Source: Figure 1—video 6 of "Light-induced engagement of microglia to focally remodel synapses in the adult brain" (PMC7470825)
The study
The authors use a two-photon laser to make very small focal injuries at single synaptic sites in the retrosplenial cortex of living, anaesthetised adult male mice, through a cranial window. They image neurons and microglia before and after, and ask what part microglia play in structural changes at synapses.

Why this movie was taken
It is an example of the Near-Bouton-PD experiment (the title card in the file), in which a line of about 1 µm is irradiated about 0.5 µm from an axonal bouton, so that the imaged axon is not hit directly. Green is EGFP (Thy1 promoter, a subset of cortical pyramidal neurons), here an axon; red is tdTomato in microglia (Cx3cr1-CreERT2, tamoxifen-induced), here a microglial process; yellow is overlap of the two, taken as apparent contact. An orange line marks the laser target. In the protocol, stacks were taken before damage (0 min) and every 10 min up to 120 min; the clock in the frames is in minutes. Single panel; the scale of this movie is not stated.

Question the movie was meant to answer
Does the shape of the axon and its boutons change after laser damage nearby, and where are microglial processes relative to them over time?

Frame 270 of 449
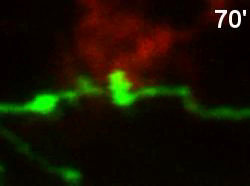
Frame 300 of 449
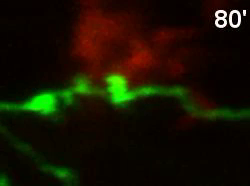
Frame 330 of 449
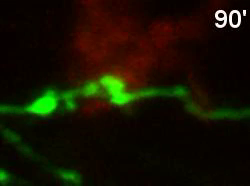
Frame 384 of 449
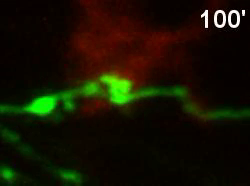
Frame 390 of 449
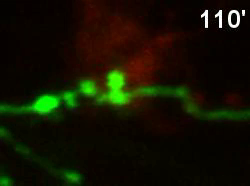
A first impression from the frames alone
A second side swelling emerges on the same shaft and ends on a stalk. Seen: a shaft stretch with no distinct side projection at baseline carries a swelling at 60 min, a stub toward the lesion at 70, a knob at 80, a round bright knob at 110 and a stalked one at 120 min. Inference: this could be a new terminaux-type bouton or filopodium, cytoplasm from the middle bouton, or mild beading. A second projection on the lesion side suggests a response of a local axon stretch rather than one bouton's peculiarity. The same study's depleted example also produced a stalked swelling, so microglia may not be required.

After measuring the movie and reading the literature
Second side knob on an injured axon
After a tiny laser injury beside one axon, a stretch without a distinct side knob grew one that ended on a short stalk; the paper's own caption for this movie already says that filopodia formed from both the targeted and an adjacent bouton.

The knob is real in one axon, but what it is cannot be tested here. There is no z-stack, synaptic label or baseline movie, and the other movies do not repeat the pair: 0 of 2 Near-Bouton movies examined show two lesion-side projections, and 1 of 2 shows a single stalked one.

Seen: the movie holds 13 images. Between the outer and the targeted bouton, the shaft has no distinct side projection at 20-40 min, swells slightly at 50-60, stands out toward the lesion in all 6 images from 70 to 120 min, is a round bright head at 110, and shows a head and foot in 1 image, 120 min. The change comes in two steps with a plateau; away from the middle bouton the rise even dips at 90-100 min. The outline measure wanders by 4-8 px on shafts without a visible new knob, so the first step rests mainly on the integrated signal: green beyond the shaft rises from under 300 at 20-40 min to 6321 at 70 and 15463 at 120 min, and the whole segment roughly doubles. Thresholds do not change this; the control shaft is flat and red is low.

Inferred: a filopodium-like outgrowth from a new swelling. Injury beading with buckling is the chief rival; it would also add signal, but known beading in cut axons resolves within 20-30 min. Total and peak green fall as the stalk appears, so the last step may partly be a knob tilting into view. Free length is about 0.7-0.8 um by my scale estimate, perhaps below the authors' 1 um cut-off.

The idea of a responding stretch of axon gains one small stub on the opposite side, which equally argues against a response only toward the lesion. As to microglia, one depleted example forms a stalk, and 7 filopodia on 7 axons were counted in depleted mice, so they are not strictly required; the paper nevertheless reports that depletion lowers bouton filopodia.

The source paper has it: the legend of this movie names filopodia from adjacent and targeted boutons, and Fig 1-supplement 2C prints the 110 and 120 min images. The 'adjacent' one is not marked; this knob is the likely candidate. The paper also counts such filopodia, in 79.55% of Near-Bouton replicates, more often at newly formed boutons. Left as new is an order of events in one axon, so interest is low.

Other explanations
(1) Injury beading plus buckling of the axon (about 18%). For: large shifts of the middle bouton at 0-20 min; weak signal between knob and middle bouton (minimum 58-130); added total signal fits a bead as well as an outgrowth. Against: beading in cut cortical axons resolved in 20-30 min (PMC12969063), whereas this starts at 60-70 min; the 120-min head-and-foot shape. (2) A structure along z tilting into the plane (about 9%). For: 1 um z-step; peak and total green fall from 110 to 120 min as lateral extent rises, so the last step, the stalk itself, may be a tilt of an already formed knob. Against as the whole story: segment total doubles from 50 to 110 min. It cannot be excluded without the stack. (3) Cytoplasm from the middle bouton: a source of material, not an alternative shape; untestable because that bouton is saturated (90-171 px); its clipped signal rises rather than falls. (4) Crossing neurite or bleed-through (<3%): none visible; red low.

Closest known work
Nearest: PMC7470825 (opened), the source paper: same axon, filopodia from adjacent and targeted boutons; left as new is only the order of events in one axon and the opposite-side stub. PMC12969063 (opened in passages): laser axotomy of Thy1-GFP-M cortical axons with terminaux boutons (1-5 um side structures), beading within 20-30 min, modest turnover increase; differs in cutting the axon and imaging every 48 h. PMC13715708 (opened in passages): activity-driven presynaptic filopodia that contact spines and shafts; no laser injury in the passages read. PMC7886671 (opened in passages): rapid reversible varicosities, supports rival 1. PMC12119023 not opened.

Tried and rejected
A first chord ending beside the middle bouton was biased at 20, 30, 90 and 100 min by that bouton's projection; replaced by one ending at x=142. The wording 'graded growth across 7 images' in my first draft was dropped: the growth is two steps with a plateau (28, 36). The outline measure was tested on three shaft segments without a visible new knob, and its wander (4-8 px) means that small steps carry little weight (36). Registration on other landmarks disagreed by several px (9). GFP transfer between boutons is untestable (saturation, 21). Searches (15-17, 24, 25, 35) found no description of this order outside the source paper.

